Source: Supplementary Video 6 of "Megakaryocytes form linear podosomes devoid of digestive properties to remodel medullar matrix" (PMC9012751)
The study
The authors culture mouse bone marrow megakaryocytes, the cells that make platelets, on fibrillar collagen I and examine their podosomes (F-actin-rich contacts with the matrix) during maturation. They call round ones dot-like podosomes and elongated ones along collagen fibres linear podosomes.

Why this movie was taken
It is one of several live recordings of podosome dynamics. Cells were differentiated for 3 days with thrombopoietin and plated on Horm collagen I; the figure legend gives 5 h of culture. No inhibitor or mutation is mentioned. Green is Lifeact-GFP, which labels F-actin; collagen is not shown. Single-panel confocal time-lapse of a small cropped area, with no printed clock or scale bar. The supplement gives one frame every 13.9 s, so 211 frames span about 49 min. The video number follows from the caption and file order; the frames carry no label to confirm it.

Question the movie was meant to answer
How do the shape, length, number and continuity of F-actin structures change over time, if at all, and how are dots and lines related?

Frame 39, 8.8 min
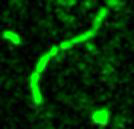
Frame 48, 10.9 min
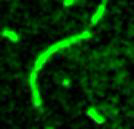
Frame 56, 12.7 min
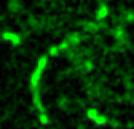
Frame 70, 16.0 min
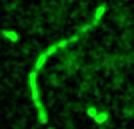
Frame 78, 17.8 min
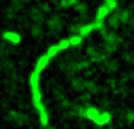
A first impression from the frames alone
The first break at 8.8 min falls at boundaries that last to the end, even after a seamless repair. In the frames, the main gap and the lower notch at 8.8 min lie, once the drift of the outer rod is allowed for, at nearly the places where the line is pinched at 13.9, 22.2, 38.0 and 43.1 min. Between these times, at 10.9 min, the band looks smooth and unbroken. The notes date this site memory only from 12 min. The slight narrowing near one end in frame 1 may already sit at the mid-line notch, though this is tentative. Inference: the smooth band may already be a row of discrete cores with fixed borders that filling and saturation hide, or the collagen or adhesions may carry a pattern that outlasts the actin. If so, 'linear' and 'dotted' are two filling states of one scaffold.

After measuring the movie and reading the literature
Podosome lines can split repeatedly at same places
In one recording an actin line on collagen kept two early breakpoints for most of its life, and in a second recording one breakpoint opened five times at nearly the same place, but what marks such places was not visible and a third recording gave a mixed result.

Two tests this claim needs are missing. The line was not registered on an independent landmark, and no unsaturated actin, collagen or adhesion signal exists in this movie. The cause is therefore untested.

A megakaryocyte on collagen holds an actin line for about eight minutes, then the line begins to break into beads. Do the first breaks mark places that matter later? For the two gaps named, yes: 2 of 2. In the straightened line the main gap starts at 64 px and the lower notch at 97 px, and both can be followed to about frame 200, shifting by 3-4 px with a general drift. The main gap is missing in a few late frames and in the last one. Five late boundaries are steady, each seen in at least 96% of frames after frame 56.

The wider claim is weaker. Several dips of the first break move or vanish, and its profile matches the late one poorly (r 0.18-0.33) until about frames 51-55. The repair at 10.9 min is not shown to be seamless: the notch never closes, and the main gap fills only to near saturation.

In the early smooth band the core is saturated. Its flanks dip reproducibly near 3 of 5 later boundaries, but not consistently at the first gap, and two null tests disagree (p about 0.02; 0.06-0.27). This is suggestive only.

Of three other line movies, one clearly agrees. In Video 3 one seam opens five times within about 5 px, with saturated band between openings; its second seam recurs until frame 149, and one gap at frame 60 falls elsewhere. Video 5 is mixed: two sites persist, one seam closes without clearly reopening and a new break appears. Video 4 is too short.

The best reading is that, in these two lines, something outlasts visible actin continuity. It may be residual thin seams, adhesions or the fibre itself. A hidden row of discrete cores is disfavoured by the paper's super-resolution images and text, though not excluded for living lines. Ordinary spacing explains the distance between gaps but not their repeated position.

The paper reports fusion and fission and shows this movie up to 15 min; I found no mention of recurrence. Several figures not showing this experiment, and Supplementary Fig S8c, were not viewed. Podosome site memory is already a published idea through MT1-MMP islets, a paper I could not open. What remains new is modest: repeated splitting at the same places within two megakaryocyte lines.

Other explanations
1) Matrix pattern, such as fibre kinks or crossings (about 0.3; untested, no collagen channel). For: zigzag fibres with green dots in Video 8 (by eye, not measured). Against: nothing measured.
2) Ordinary podosome spacing with each break placed independently (about 0.1). For: spacing is in the published range; first-break profile fits the late one poorly. Against: positions repeat within about 2-5 px.
3) Imaging artefact: saturation, focus, compression, path bias (about 0.05 for late gaps, more for early dips). For: heavy saturation and whole-line dimming. Against: dimming is global, gaps local; synthetic tube is flat.
4) True fusion, then fresh fission at a weak point re-made by bend or tension (about 0.1): not excluded while the band is saturated; bends were not tested against gap positions.

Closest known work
Nearest opened: PMC9012751 (source; passages and figures): same dot/line interconversion; what is left as new is only the recurrence of gaps at the same places. PMC12364889 (2025 megakaryocyte review, passages opened): repeats alignment and fusion; no recurrence found. PMC1779809 (passages opened): osteoclast sealing zone as a continuous band of podosome-related units; fixed cells, no recurrence examined.
Nearest in idea, NOT opened: PMC4828691, 'Metalloproteinase MT1-MMP islets act as memory devices for podosome reemergence', not in the open collection, known by title in PMC8130409's reference list. Same: podosome site memory. Differs: there MT1-MMP; the source titles Fig S7 'MT1-MMP is not part of MK linear podosomes', not tested at these sites.
PMC3258174 (linear invadosomes on collagen I): not openable. Abstracts only: PMC4179490 (long-lived beta2 integrins in podosome clusters), PMC10202956 and PMC5802837 (podosome oscillation).

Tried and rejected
All boundaries fixed at 8.8 min: rejected, whole-profile r 0.18-0.33. Core intensity in frames 13-36: uninformative, saturated. Early dips as path artefact: synthetic uniform tube is flat, though its correlation with the late pattern reaches 0.38-0.41 in frames 25-36, close to the real 0.38-0.51, so correlation alone is weak evidence there. Early prediction of all gaps: fails at 37 and 64; nulls disagree. First-break comb test frames 38-41 p = 0.066; 38-46 p = 0.019. Camera-fixed pattern: unlikely, gaps stay on a line that drifts about 4 px. Video 3 distance to rod end (26.0 +/- 4.6, then 29.5-32.5 px) is poor registration because the end moves.

